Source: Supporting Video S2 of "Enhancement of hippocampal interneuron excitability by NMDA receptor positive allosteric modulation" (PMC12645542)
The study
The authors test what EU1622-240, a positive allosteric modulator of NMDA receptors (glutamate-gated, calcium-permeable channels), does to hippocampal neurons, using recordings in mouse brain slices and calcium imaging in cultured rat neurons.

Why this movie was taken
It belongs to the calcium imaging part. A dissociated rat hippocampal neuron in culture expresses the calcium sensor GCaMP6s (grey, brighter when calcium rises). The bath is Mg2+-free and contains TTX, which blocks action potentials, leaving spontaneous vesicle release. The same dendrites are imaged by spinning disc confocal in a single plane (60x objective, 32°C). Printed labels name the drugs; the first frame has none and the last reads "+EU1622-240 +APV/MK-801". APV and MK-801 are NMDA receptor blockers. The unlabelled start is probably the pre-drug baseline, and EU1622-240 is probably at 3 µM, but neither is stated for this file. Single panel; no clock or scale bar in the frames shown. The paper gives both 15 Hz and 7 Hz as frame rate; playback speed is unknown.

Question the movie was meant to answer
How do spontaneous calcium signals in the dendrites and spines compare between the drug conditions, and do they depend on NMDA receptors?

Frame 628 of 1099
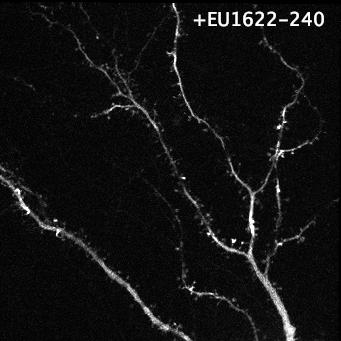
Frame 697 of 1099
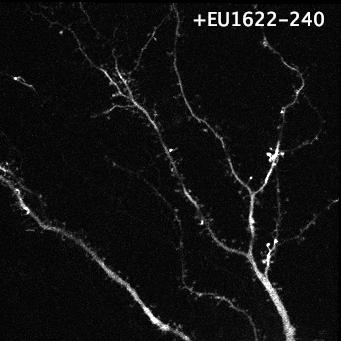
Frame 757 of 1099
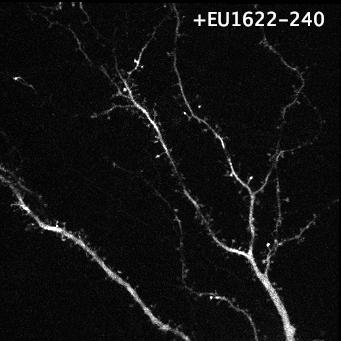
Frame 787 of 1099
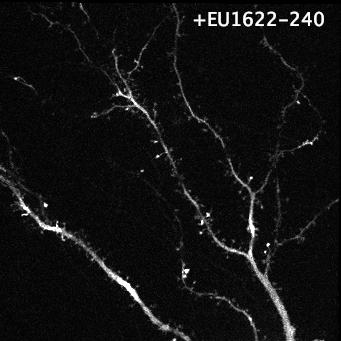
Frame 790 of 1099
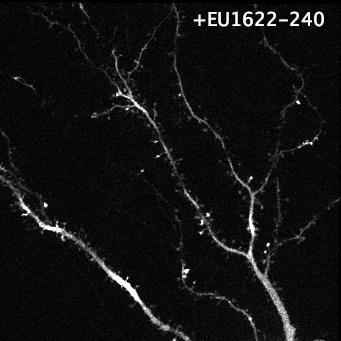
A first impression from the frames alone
One spine is lit in every sampled frame for about 93 frames under the modulator. Seen: this spine head is bright at 697, 722, 753, 757, 785, 787 and 790, while the shaft below it brightens and dims. A spine at the same place is also lit at 597, but not clearly at 628 or 659. It is no longer bright in the first sampled frame under the blockers. The notes do not mention it. Known: GCaMP6s decays over about a second or a few, shorter than this hold at either stated acquisition rate if the frames are consecutive. Inference: either the synapse is hit by rapid repeated release, or its NMDA receptors stay open unusually long or respond to ambient glutamate. A plateau at one synapse would be a different effect from larger or more frequent quantal events.

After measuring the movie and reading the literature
Drug-treated spine holds its calcium signal for seconds
With the NMDA receptor enhancer present, one dendritic spine switches on abruptly and stays lit until the clip ends, but other sites in both movies do the same and the paper's own Figure 7 already plots such prolonged responses.

What is untested comes first. Nobody imaged glutamate release here, there is no vehicle movie, and the target's hold ends at a splice, so its cause and natural length are unknown.

Spontaneous release normally gives a spine a brief calcium flash. The first reader saw one stalked spine lit in every sampled frame from 697 to 790 under the modulator. The trace confirms it: the head switches on between 695 and 697 and is bright in every decoded frame to 789, where the file jumps to the blocker recording. The core is clipped at the display ceiling, but rim and neck pixels that never clip also hold, sinking slowly with no dip beyond about a quarter of the signal over eight frames. An earlier event in this spine decayed with a constant of about nine frames, so a decay would have been seen. Drift is negligible. Under blockers the signal is gone, but the spine's shape or focus has also changed.

The spine is not special. In this movie 31 of 337 drug-period sites, spines and shafts together, stayed lit for 80 frames or more, against 0 of 58 in baseline. In Video S1, where almost no pixels clip, 0 of 109 events before drug and 33 of 265 after held for 40 frames, at 24 of 99 sites. At 40 paired locations the longest hold grew in 35 and shrank in 5. Larger peaks do not account for all of it, although at middling peaks the median hold did not change. Chance overlap of ordinary events predicted fewer than one such hold (all).

Some results cut against a clean plateau. Fourteen of 33 holds dipped by more than 30%, which suits bursts of release. In the target, release would have to recur about every three frames, but sensor saturation could hide dips. Fifteen of 33 S1 holds sit well below another peak at the same site, which argues against saturation there, not in the target. Persistent receptor activation fits the drug's raised agonist potency, yet evoked NMDA currents in slices decay within a few hundred milliseconds and were not significantly slowed.

The source paper already shows the effect. Figure 7A is spaced expressly to demonstrate prolonged responses and several Figure 7B traces are plateaus. It counts events, amplitudes and integrated signal, not durations. What remains is a small measurement: in one neuron, holds lengthened more than the falls that followed. The observation is real and the first reader's mechanisms are possible, but it is an example of a published effect.

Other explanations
1. Persistent receptor activation (raised agonist potency letting few receptors or residual/ambient glutamate keep the signal on), 0.35. For: the paper says this drug raises potency and prolongs responses. Against: EPSC decay not significantly changed; ambient glutamate alone does not explain sudden onsets at single spines. Untested.

2. Repeated release in bursts, 0.35. For: 14 of 33 S1 holds dip by more than 30%. Against in the target: the largest drop of about 25% with a 9-frame decay would need a release about every 3 frames for 92 frames, unless saturation hides dips (inference). Chance overlap of independent ordinary events is a poor fit: simulation from shorter drug events gave 0.35 holds on average at the observed rate and 6.6 at four times the rate, against 33 observed. The simulation does not exclude clustered bursts.

3. Indicator saturation over a slowly falling calcium load, 0.25. For: the target hold is at about the level of its earlier peak. Against elsewhere: 15 of 33 S1 holds sit below 85% of another peak at the same site. The other 18 are uninformative or compatible.

4. Display clipping, frozen frames, drift or focus alone, 0.03.

5. L-type channel plateau, 0.02. The authors' reply says nimodipine was present, though the Methods passage listing the imaging solution does not name it.

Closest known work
PMC12645542 (source; opened) is the nearest. Same: prolonged spine calcium under EU1622-240, lost under blockers. Differs: no hold durations, no separation of hold from fall. What is left as new is only that measurement.

PMC6541874 (opened, searched passages): spontaneous NMDA receptor calcium transients at single cultured hippocampal spines; discusses open time and burst duration. No modulator; 'plateau' and 'long-lasting' gave no passage.

PMC5967867 (opened, searched passages): a different NMDA receptor modulator series; EU1794-27 raises agonist potency, prolongs deactivation and makes nanomolar contaminating glycine more active. A precedent for persistent activation, not spine imaging.

PMC9371948 (opened, searched passages): similar spine calcium assay with receptor antibodies, no potentiator.

PMC10245146 (abstract only): CNS4 sensitises receptors to ambient agonist; no spine imaging.

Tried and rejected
Drift, within-segment focus jump, frozen frames. Clipping as the whole story. Uniqueness of this spine. Larger events alone (amplitude matching) and chance overlap of independent events (simulation) as sufficient causes in S1. A clean flat plateau as the general rule: rejected, 14 of 33 holds dip by more than 30%. Calibrating time from the Figure 7A boxed spine: failed, its long drug response is not in this clip. S1's printed clock gives about 62 s for 749 frames, about 12 Hz, which agrees with neither stated rate; 92 frames would be about 6, 8 or 13 s at 15, 12 or 7 Hz if frames are consecutive. Early S1 'long runs' in a check included the printed clock and are not used.

